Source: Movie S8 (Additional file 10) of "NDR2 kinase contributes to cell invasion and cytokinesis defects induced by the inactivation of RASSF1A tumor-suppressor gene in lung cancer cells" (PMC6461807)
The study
The authors use siRNA to deplete RASSF1A, a tumour suppressor often inactivated in lung cancer, in cultured human bronchial epithelial cells (HBEC-3). They study migration, invasion and cell division, and test the roles of the NDR1/2 kinases, GEF-H1, RhoB and YAP.

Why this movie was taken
It is one of several live recordings used to follow and score division in individual cells. The cells here are HBEC-3 transfected with siRNA against RASSF1A; siNeg-transfected cells, the control, are in a separate file. It is a single greyscale panel with no fluorescent marker apparent; the exact contrast method is not stated. Cells were kept at 37 °C in 5% CO2 on coverglass-bottom dishes and imaged every 2 min with a ×20 or ×60 objective (which one was used here is not stated). There is no printed clock or scale bar, and whether every acquired frame is in the file is not stated.

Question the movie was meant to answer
How does division proceed over time in RASSF1A-depleted cells, and what becomes of the cells that attempt it?

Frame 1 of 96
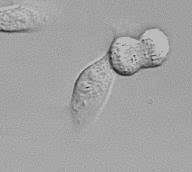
These are human bronchial epithelial cells depleted of RASSF1A, a scaffold protein that, in other work, binds microtubules and feeds into Hippo/NDR kinase signalling. Normally such a cell rounds up for mitosis and separates its chromosomes. RhoA, activated at the equator by its exchange factor Ect2, then drives an actomyosin ring that pinches the cell in two. The daughters respread, still joined by a microtubule-filled bridge until abscission cuts it. In earlier work on these HBEC-3 cells, losing RASSF1A inactivates the exchange factor GEF-H1 and lowers RhoB activity while leaving RhoA levels unchanged [PMC6180646], so the bridge, adhesion and respreading could suffer even if the RhoA ring works. The movie tests whether that sequence finishes.

The recording opens with one cell apparently already in cytokinesis: two rounded, thick lobes share a broad waist, as expected of a furrow that is only partly ingressed. Granular cytoplasm runs across the waist, suggesting the halves are still continuous. The outer end of one lobe bulges smooth and nearly free of granules, perhaps a large bleb where the polar cortex has yielded to pressure, though strong shading over a thick cell could hide detail there. Without a DNA marker, I cannot exclude two rounded cells pressed together. The neighbour touching the pair is flat and elongated, with a probable nucleus and dark nucleolus, so it is in interphase; another spread cell lies apart.

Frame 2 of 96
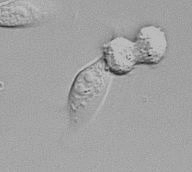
The dividing cell is furrowing further and elongating: its waist has narrowed modestly and the two lobes sit slightly farther apart. That fits an equatorial actomyosin ring tightening while the spindle midzone and the polar cortex push the halves apart, though neither is labelled. Granular cytoplasm still crosses the waist, so the halves are probably still joined. The coordinated narrowing favours one cell in cytokinesis over two cells pressed together. RASSF1A loss has therefore not prevented ingression so far.

Small knobs now roughen the pole beside the interphase neighbour, and the far lobe's outline has become lumpier. These are probably polar blebs, which in other dividing cells vent the pressure raised by a contracting cortex; retraction from the neighbour could also leave such knobs. Because a similar smooth, granule-poor area now appears in the other lobe, the large bleb I suggested earlier is less likely than saturated contrast over thick, rounded cytoplasm. The neighbour stays flat and spread.

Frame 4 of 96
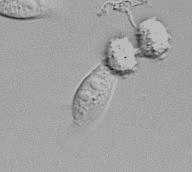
The furrow has now closed almost completely, leaving the two daughters joined by a short, narrow neck where a broad granular waist stood before. Most of the constriction happened within these two frames, about 4 min if every acquired frame was kept. In other animal cells, the ring at this stage compacts midzone microtubules into an intercellular bridge, so the neck is probably that bridge forming. RASSF1A-depleted cells can therefore ingress a furrow; whether the bridge holds and is cut remains open.

The daughters stay thick and rounded, with no respreading yet. Small knobs come and go on the far daughter's surface, supporting polar blebbing driven by cortical contraction. The branched strand near it drifted in and is not a cell extension.

The interphase neighbour contains two rounded bodies, now distinct and already faintly visible in the first frames, so my single-nucleus reading is uncertain: they could be nucleoli, vacuoles or two small nuclei, the last hinting at an earlier failed division.

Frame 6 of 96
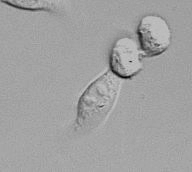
The daughters' cortex is calming as ingression ends. The small knobs that studded both cells have mostly been withdrawn within about 4 min, if no frames were dropped, leaving smooth, rounded outlines. In other dividing cells, blebs retract when actin and myosin reassemble beneath the membrane, and blebbing subsides as furrowing pressure eases, so RASSF1A loss has probably not locked the poles in runaway contraction at this stage.

The short neck persists, with a small lumpy swelling in it. This could be midbody material or just a membrane bulge; without a tubulin marker I cannot tell. The daughters pivot slightly about it but move no farther apart, which suggests they are still tethered and have not begun the traction that normally stretches a bridge. Neither has clearly respread.

The interphase neighbour narrows and shifts with the near daughter, consistent with continued contact. Its two rounded bodies persist, making transient vacuoles less likely but leaving nucleoli or two nuclei unresolved.

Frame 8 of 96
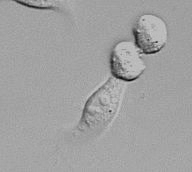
The daughters remain tethered and have not started to pull apart. Their centres stay about as far apart as before while the pair pivots about the neck, so their facing surfaces now nearly touch on one side. That suggests the bridge is acting as a hinge between two weakly attached, rounded cells. The neck still looks narrow and lumpy, with short fine projections that could be membrane folds or retraction fibres, so neither abscission nor furrow regression is evident.

The near daughter broadens slightly and keeps a small blunt corner on its free side. This may be a first local protrusion or a lasting bulge, and it is too small to call respreading.

The interphase neighbour slides sideways and narrows, and the distant spread cell also shifts, while fixed debris stays put, so these cells are moving actively. The neighbour now shows an extra small round body beside the two earlier ones, which makes vacuoles plausible again and weakens the two-nuclei reading.

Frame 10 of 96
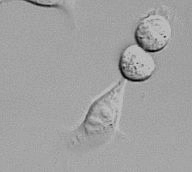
The far daughter has probably begun to respread. A thin, ruffled veil appears along its outer pole only in the latest frame, so it formed within about 2 min if no frames were dropped. In other cells leaving mitosis, Rac and Arp2/3-driven actin rebuilds such lamellipodia, often at the poles away from the furrow. Drifting debris is a weaker alternative, and persistence will settle it.

The near daughter shows no such sheet. Its blunt corner has smoothed away, so my suggestion of a first protrusion there looks wrong. Both cells are rounder and now press together, hiding the neck. The far daughter's rim still marks a sharp boundary, so the furrow has not visibly reopened, but I cannot tell whether the bridge is intact or cut.

The interphase neighbour draws its end at the near daughter into a taper that still touches it, while a broad thin sheet spreads at its opposite end, as in a migrating cell stretched against a lingering adhesion. Its extra round body is no longer distinct, which fits a transient vacuole.

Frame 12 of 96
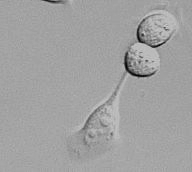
The far daughter is respreading. The veil at its outer pole has persisted and become a smooth, thin rim around the outer side, with the cell body leaning toward it, so drifting debris no longer explains it. Actin polymerisation, probably under Rac and Arp2/3, would push this rim out while new adhesions anchor it. Fainter curved traces beyond it may be more lamellipodium or retraction fibres.

The near daughter stays round; its small corner reappears and fades between frames, so it has not formed a stable protrusion. It follows its sister away from the neighbour and the two remain pressed together, consistent with bridge tethering or simple adhesion. Their boundary is sharp, with no sign of furrow regression, but the bridge is hidden.

The interphase neighbour moves the opposite way behind its broad front, drawing its rear into a long, thin tail that still touches the near daughter. A lingering cell-cell adhesion probably holds the tip, so the tail lengthens under traction from both sides.

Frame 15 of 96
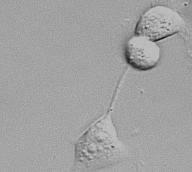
The far daughter is now flattening and polarising, while its sister stays round. Its curved side has pulled into a straight, taut edge ending in a pointed outer corner, with a faint sheet reaching beyond it. In other spreading cells, adhesions pin such corners while actomyosin straightens the free edge between them, so this daughter is probably gripping and pulling. The near daughter shows no stable protrusion and now overlaps its sister, perhaps riding partly on top. It shifts slightly the same way, consistent with tethering or adhesion. The sisters have therefore left mitotic rounding unequally, but the bridge remains hidden, and neither a cut nor furrow regression is visible.

The interphase neighbour keeps crawling away, drawing its tail into a longer, thinner thread that still holds at the near daughter. Many rounded bodies now fill its cytoplasm. A focus shift probably helps reveal them, but their number favours vesicles or vacuoles and further weakens the two-nuclei reading.

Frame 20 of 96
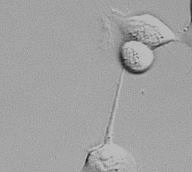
The far daughter is being drawn out in two directions, moving from a rounded post-mitotic shape towards a spindle. A faint, wrinkled sheet emerges from its previously bare side by about frame 17 and widens over the next few minutes. At its opposite, pointed corner it meets another cell: a dark-edged body enters beside it from about frame 16, and by frames 18-20 a thin sheet joins that body to the daughter's tip. The daughter is therefore held between its own new protrusion, probably driven by branched actin, and a contact that may be a cell-cell adhesion. Actomyosin tension between the two, or pulling by the newcomer, would stretch it into this shape, so its form is not proof of a firm grip on the dish.

The near daughter remains round and granular, without a lasting protrusion, and moves only slightly alongside its sister. Being perched on the sister, poor adhesion or sustained cortical contractility could each explain this delay. The bridge is still hidden, so abscission cannot be judged.

The interphase neighbour crawls farther off, and its tail becomes longer and straighter, meaning it is under tension yet still held at the near daughter. The tapered rear of its body has rounded into a broad shoulder, as the body outpaces its attached tail.

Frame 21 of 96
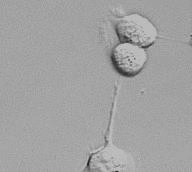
The far daughter has lost its hold on one side and contracted back towards a rounder shape. The contact between its pointed corner and the cell beyond it has given way: that cell is now only at the very edge of view, and a single thin strand runs from the daughter towards it, either a retraction fibre or a drawn-out cell-cell link. The daughter's body shifts towards the wrinkled sheet opposite. This happened within one frame, about 2 min if none were dropped, fast enough to suggest stored actomyosin tension being released when the contact or its adhesions failed. Its sheet-side edge has also become steep, so the cell has thickened. In other work, RASSF1A loss in HBEC-3 inactivates GEF-H1 and lowers RhoB without changing RhoA [PMC6180646], and RhoB-depleted prostate cancer cells spread poorly and often round up [PMC3376739]. Weak new adhesions are therefore a better guess than excess RhoA contractility, though nothing here reports either.

The near daughter stays round and moves alongside its sister, with their boundary still sharp and the bridge hidden.

The interphase neighbour's tail has apparently let go of the near daughter: a gap now separates its tip from that cell, though a very fine strand could be unresolved. The tail remains straight and has barely recoiled, so its tip may still stick to the dish.

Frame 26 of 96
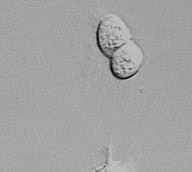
The far daughter is crawling as a compact body rather than reflattening: over about 10 min, if no frames were dropped, it moves towards its wrinkled sheet and draws out into a smooth oval. Its trailing retraction fibre fades, so the last hold on the old side has probably been lost. The sheet itself becomes fainter, which fits weak, unstable adhesions better than firm spreading.

The sisters pivot around each other without separating. The far one's lower end slides along its sister's flank, while the near one stays thick and granular, only slightly less circular. Their sharp boundary argues against furrow regression, but a hidden bridge or ordinary cell-cell adhesion could hold them together. Faint wrinkles beside the near daughter may be new lamella, though I cannot say whose.

The neighbour's tail collapses to a short, frayed stub mainly by frame 23, then changes little as the body leaves view. That confirms release from the near daughter; the delayed recoil suggests its tip briefly stuck to the dish before actomyosin tension pulled it in.

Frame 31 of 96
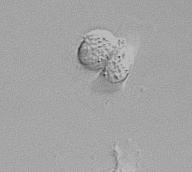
The near daughter has finally begun to respread. A thin sheet appears beneath its free side by frame 27-28 and keeps widening, and a second faint sheet opens on its outer flank. As they persist, the cell's steep rim fades and its granules spread out, so the body is flattening. Actin-driven lamellipodia gaining adhesions would explain this, and argue that its earlier delay was not a permanent block.

The far daughter again fails to hold its shape. It broadens at its base while keeping a tapered outer pole, then that pole pulls in between the last two frames, about 2 min if none were dropped, and the cell rounds up against its sister. Adhesion failure under actomyosin tension remains the likeliest cause.

The boundary between the sisters loses contrast after about frame 28 as the near one flattens, but the far daughter's rounded outline can still be followed along the contact, ending in a deep notch. Two cells pressed together or overlapping explain this better than a reopening furrow, although the hidden bridge leaves abscission undecided.

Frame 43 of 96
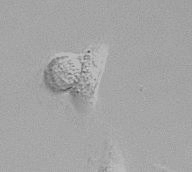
The near daughter has now respread, while its sister remains round. Its two sheets lengthen in opposite directions through about frame 39, and between them the free side is pulled into a straight, slightly hollow edge. Rac/Arp2/3-driven protrusion at both ends, with actomyosin tension across the unanchored edge, would produce this shape. The span then shortens somewhat, so its grip is still being remodelled.

The sisters travel together toward the far daughter's free side, by about one rounded daughter's diameter in 24 min if no frames were dropped. Faint wrinkles come and go ahead of that cell, probably a thin, weak lamella; its rim softens late, hinting at flattening, though focus could contribute. Shared movement fits adhesion or a hidden bridge.

The line of contact stays traceable between them, clearest at frames 33 and 43, which supports two apposed or overlapping cells and argues against furrow regression so far. It does not establish abscission.

Nearby, the former tail stub gives way to a broad, thin sheet, suggesting the neighbour, if it is the same cell, has switched from retracting to protruding on that side.

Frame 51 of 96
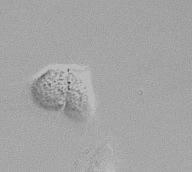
The far daughter may at last be loosening its rounded shape, but how far it has flattened is unclear. Its steep circular rim breaks down from about frame 46, when small ruffles appear at its outer pole. It then becomes a broader dome with a clear margin along one side. The pair's combined footprint changes little, however (about 7% larger than at frame 43), and the focal plane is drifting, which alone can fade a steep rim and bring surface granules into view. Modest actin-driven protrusion is likely, given the ruffles, but full respreading is not shown, and this cell has lost its hold twice before.

The near daughter withdraws its drawn-out corner mainly between frames 47 and 50, leaving a blunter, broad lamella. This is probably the release of a trailing adhesion as the pair keeps moving toward the far daughter's side.

A deep cleft and a line of dark granules still mark the sisters' contact, but the thin margin opposite the cleft now runs smoothly across both. Overlapping lamellae or partial furrow regression could produce that, and abscission remains unproven.

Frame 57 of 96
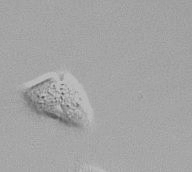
The sisters are drawing into one compact, elongated unit as the cleft between them fills. The cleft shallows from frame 51 to 54, and by frame 57 their cell bodies share an almost straight free edge. Their combined footprint hardly changes while the unit becomes longer and narrower, so this is rearrangement rather than further spreading. The far daughter's outer end draws into a point beside a clear margin, suggesting some hold there. The near daughter's remaining square corner rounds off.

Two processes could close the cleft: the sisters zipping together along a cadherin-type junction, as epithelial cells do elsewhere, or a regressing furrow merging them. A nearly straight line crosses the cell bodies at frame 55, and a small dark notch persists where it meets the thin margin, favouring two apposed cells and weakening my reading of that margin as seamless. The line breaks up by frame 57 into a row of granules, but the image is drifting out of focus, so its loss says little about fusion. Without membrane or DNA markers, neither abscission nor binucleation can be called.

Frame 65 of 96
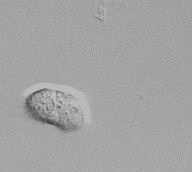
The two daughters now pull in as one compact, rounded unit instead of spreading further. Both outer ends lose their points, mostly between frames 62 and 64, and the pair's footprint shrinks by about 12% from frame 57. This is probably adhesion release under actomyosin tension, so the far daughter's hold was again temporary. A clear margin still curves around one side. It may be a thin lamella, but in this defocused stretch the sloping edge of a thick cell could look similar, so partial rounding is not excluded.

The notch in that margin vanishes by about frame 60-61, leaving it seemingly continuous over both cells, which on its own would make furrow regression more plausible. Against that, a line of granules crosses the middle at frames 62-65, and a shallow dip persists in the opposite edge. Tightly joined or overlapping sisters fit both, so fusion and abscission remain unproven.

The neighbour's sheet withdraws from view, leaving the pair isolated.

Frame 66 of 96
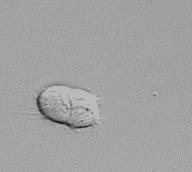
The sisters now look like two closely apposed cells rather than one fused cell. A curved boundary crosses most of the joined bodies, with a shallow indentation on each side, as expected where two cells press together along an adhesive contact. It lies where the faint midline was one frame earlier, so the contact had probably persisted while the image was out of focus. My earlier point that the vanished notch favoured furrow regression is therefore weakened. A partial furrow or surface fold could still mimic this line, and abscission remains unproven.

This is almost certainly the same pair. The field jumps and comes back into focus in this frame, but the fixed debris speck moves by the same distance as the cells, and the pair keeps its outline, orientation and size (footprint within 1%). Both bodies are still thick and steep-sided, so the sisters had not fully respread. The clear margin is no longer evident, as expected if it was partly the blurred edge of thick cells. Short projections mark one outer end and fine strands trail from the other, probably retraction fibres left by the contraction just seen.

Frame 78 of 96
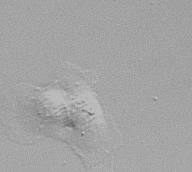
Both cells are respreading together, and the boundary between them is fading. The cell with the prominent dark granule starts first, its margin thinning by frame 68. Its partner follows by frame 70, and by frame 72 broad lamellae, probably driven by Rac and Arp2/3, extend in several directions. The pair's footprint nearly doubles by about frame 74. A smooth, hollow edge then links two of these sheets, as expected of actomyosin tension between adhesions. This prompt, nearly joint spreading contrasts with the sisters' earlier staggered attempts, so both have now found a lasting grip.

The contact line sharpens as the cells flatten, is clearest at frames 70-72, breaks up by frame 74, and by frame 78 leaves a dark patch with granules apparently continuous across it. Focus stays steady over these frames, so the fading is not blur. The furrow may be regressing after the bridge failed to be cut, which would leave one binucleate cell; this revives the fusion reading I weakened at frame 66. Two thick mounds persist, however, and flattened, overlapping sisters with lower edge contrast could look the same. Neither nuclei nor the bridge can be resolved.

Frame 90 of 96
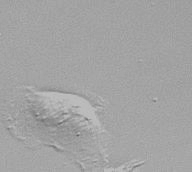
The two cell bodies now behave as one cell, making late furrow regression the leading reading. The two mounds and the cleft between them persist through about frame 82. The dark patch where they met then shrinks and is gone by frame 86, about 28 min after the boundary was sharpest if no frames were dropped, and by frame 90 a single dome spans both former bodies. Granules lie across the middle with no boundary between them, although focus is unchanged. An uncut bridge that reopened would merge the cytoplasm this way and leave a binucleate cell. Tightly overlapped sisters could still mimic it, since neither nuclei nor membranes are resolved.

The merged body also polarises as a unit. The lamella over the former cleft withdraws by frame 84-86, leaving a smooth, taut edge with short strands, probably retraction fibres. On the opposite side the hollow margin fills out into one broad, ruffling sheet. Actomyosin contraction at the rear with actin-driven protrusion at the front would explain this shared front and back. The textured strand by the sheet's tip in frame 90 alone is probably drifting debris, not another cell.

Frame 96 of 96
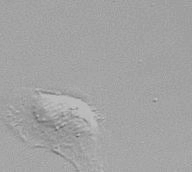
The presumed merged cell holds together as one unit to the end of the movie. No cleft or boundary reappears across the single dome over about 12 min, if no frames were dropped, and the larger granules keep roughly their places. That stability supports furrow regression over a brief overlap of sisters, but it does not prove a binucleate cell.

The cell is still remodelling its grip. The margin between its two lamellae ruffles at frames 91-92, and the tip of one lamella folds up briefly at frame 91. By frame 94 the margin settles into a smooth, inward-curving edge, probably actomyosin tension between adhesions at either end. That lamella extends out of view, so the single broad front I described at frame 90 was short-lived.

RASSF1A-depleted cells here completed most of ingression, but stable separation was never seen. The final cell can be traced to the first division, since fixed debris and the pair moved together across the frame 66 shift. Whether RASSF1A loss is the cause cannot be judged from one division.

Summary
A dividing epithelial cell must constrict its equator with an actomyosin ring, hold the daughters on a bridge, respread them and cut that bridge. Times assume 2 min per frame with none dropped. The RASSF1A-depleted cell starts partly furrowed and narrows to a short neck by frame 4 (6 min), while its poles bleb and then calm. By frame 10 (18 min) the rounded daughters press together, hiding the neck. The far daughter protrudes and touches another cell, then loses that hold at frame 21 (40 min) and rounds again at frame 31 (60 min). The near one starts spreading at frames 27-28 (52-54 min). They travel together and never separate. Their cleft fills by frame 57 (112 min), and they contract by frame 65 (128 min). Refocusing at frame 66 (130 min) shows the same pair, still thick, with a boundary between them. They then respread together, nearly doubling their footprint by frame 74 (146 min), while the boundary, sharpest at frames 70-72, fades and is gone by frame 86 (170 min). One dome spans both bodies from frame 90 (178 min) to the end (190 min), probably through late furrow regression.

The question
The movie answers partly. Furrow ingression proceeds nearly to completion (frames 1-4), so this cell does not fail at early constriction. The daughters then remain in contact, spread unevenly and lose grip (frames 10-65). Their boundary is hard to follow only while the image is out of focus (about frames 57-65). Its later loss (frames 72-86) happens at steady focus and leaves a body that behaves as one cell. The likeliest outcome is failed cytokinesis with a binucleate cell, but neither nuclei, membranes nor the bridge is resolved, and tightly overlapping sisters remain possible. In the siNeg file and in another siRASSF1A file, flattened sisters still show an edge between them at the end, so flattening alone need not erase a boundary, though those cells are shown at higher magnification. Mitotic entry is not shown, and one division cannot establish frequency or that RASSF1A loss is the cause.

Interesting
1. The sisters respread unequally: the far one protrudes first yet loses its hold at least twice (frames 10-31), the first time as a contact with another cell gives way. In earlier HBEC-3 work RASSF1A loss inactivates GEF-H1 and lowers RhoB, not RhoA [PMC6180646], and RhoB-depleted prostate cancer cells spread poorly and round up [PMC3376739], so weak adhesion is a reasonable guess. I am confident of the behaviour, not the cause. Paxillin and β1-integrin imaging, with active GEF-H1 or RhoB added back and siNeg controls, would test it.

2. The apparent merger comes more than two hours after ingression, as the cells respread (frames 72-86). Spreading traction might reopen an uncut bridge. Alternatively, weak traction earlier may have left the bridge unstable: in profilin-1-deficient chondrocytes, weak traction accompanies bridge instability and binucleation [PMC9730121]. I have moderate confidence in merger and low confidence in either mechanism. Membrane, tubulin and histone markers would reveal bridge and nuclei; photoactivating a cytoplasmic dye in one daughter would test continuity, and confining spreading on micropatterns would test traction.

3. The interphase neighbour's tail stays attached to the near daughter, then apparently releases at frame 21 but collapses mainly by frame 23. A junction may tether mitotic cells to neighbours, with the tip later sticking to the dish. Tunnelling nanotubes, which RASSF1A depletion makes about twice as numerous and longer in HBEC-3 [PMC6180646], are an alternative if the thread hangs free of the dish. I am fairly sure of the release, less of the thread's nature. E-cadherin, paxillin, actin and tubulin imaging in several focal planes, plus laser cutting of the tail, would distinguish these.

